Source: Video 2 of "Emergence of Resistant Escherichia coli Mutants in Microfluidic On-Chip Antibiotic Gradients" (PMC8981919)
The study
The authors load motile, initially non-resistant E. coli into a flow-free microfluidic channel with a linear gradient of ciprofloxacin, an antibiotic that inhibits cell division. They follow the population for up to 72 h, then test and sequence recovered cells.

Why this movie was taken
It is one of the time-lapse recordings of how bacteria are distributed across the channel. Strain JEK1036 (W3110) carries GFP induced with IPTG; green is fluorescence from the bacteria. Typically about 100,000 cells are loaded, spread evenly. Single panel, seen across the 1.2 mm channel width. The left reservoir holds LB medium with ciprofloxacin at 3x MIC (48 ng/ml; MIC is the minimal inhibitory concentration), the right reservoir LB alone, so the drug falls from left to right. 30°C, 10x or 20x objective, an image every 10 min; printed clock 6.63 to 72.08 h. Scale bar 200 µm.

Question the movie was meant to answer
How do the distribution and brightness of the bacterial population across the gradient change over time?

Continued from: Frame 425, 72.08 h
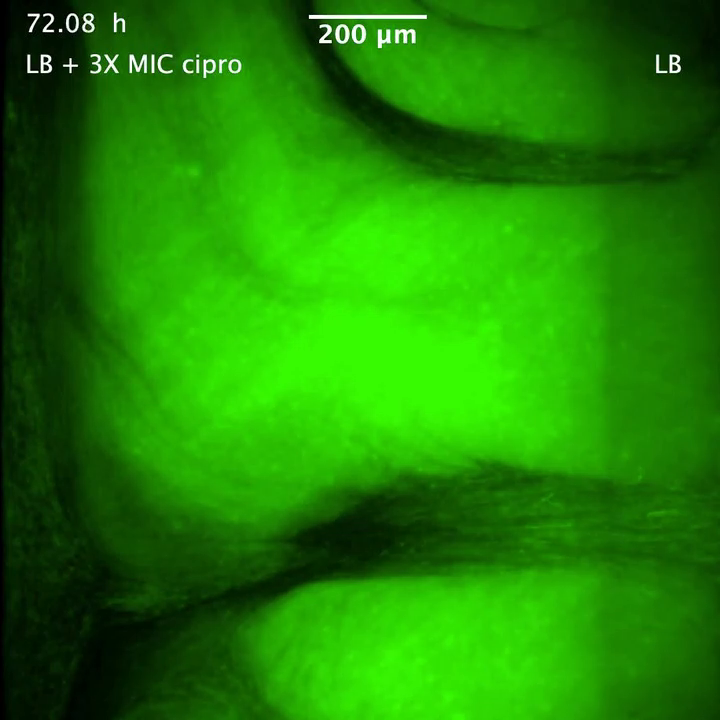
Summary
Motile *E. coli* meet a ciprofloxacin gradient. From other work, the drug traps gyrase and topoisomerase IV on cut DNA, and the SOS response then blocks division while cells elongate. At 6.63 h, detectable GFP lies in weak bands along both reservoir sides. By 7.99 h the LB-side population is the brighter, and by 16.32 h it has advanced roughly 250–300 µm up-gradient. Long threads, probably division-blocked filaments, form a cohesive mat that moves as one and slows by 24.65 h, when a dim patch begins to form in the LB-side band.

By 32.98 h this dim, thread-free population has widened, pierced the mat and spread beside the drug-side boundary; it then gains GFP through 41.31 h. From about 43.7 h an abrupt disturbance, probably pressure or flow, throws the mass back roughly 200 µm. It re-expands by 52.70 h, while a second dim finger advances from the LB side and later blends in. By 72.08 h bright, smooth masses, probably short dividing cells, dominate and squeeze the dimming filaments into narrow bands.

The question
The population shifts from two weak edge bands (6.63 h) to an LB-side front (16.32 h), then to a breakthrough lobe reaching the drug-side boundary (32.98 and 41.31 h). After the setback at 44.37 h, bright masses fill most of the channel (52.70 and 72.08 h). Brightness rises strongly overall, but unevenly: the smooth masses brighten late, the filament bands dim, and the band at the drug reservoir dims after an early gain.

The movie answers clearly where fluorescence lies, but only partly how many bacteria are there. GFP per cell, packing, depth and late display saturation all affect brightness, and dim cells may be missed. It shows neither resistance nor viability, and local drug levels are uncertain after 44 h.

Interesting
1. Smooth masses expand and bend the filament mat around them (41.31, 72.08 h). Short, dividing, perhaps resistant cells may displace filaments mechanically. I am fairly confident of the displacement, but less so of resistance. High-magnification imaging, and MIC tests and sequencing of cells sampled from each region, would test this.

2. Dim fingers twice advanced from the LB side, the first reaching about 300 µm/h or more after hours of slow widening (by 32.98 h), the second about 140 µm/h (by 52.70 h). They could be fast-growing cells pushed in by growth near the reservoir, or flow carrying loose cells. The slow onsets make growth the likelier driver, with moderate confidence. Tracer beads plus a constitutive second reporter would separate flow, cell movement and low GFP expression.

3. Compressed filaments dim while neighbouring masses brighten (52.70 to 72.08 h). Starvation, oxygen shortage, death or displacement could explain it. GFP loss or reduced synthesis is moderately likely, because a bright thread stayed nearly in place while its surroundings dimmed. Viability dye, an oxygen sensor and regrowth in drug-free LB would distinguish these.

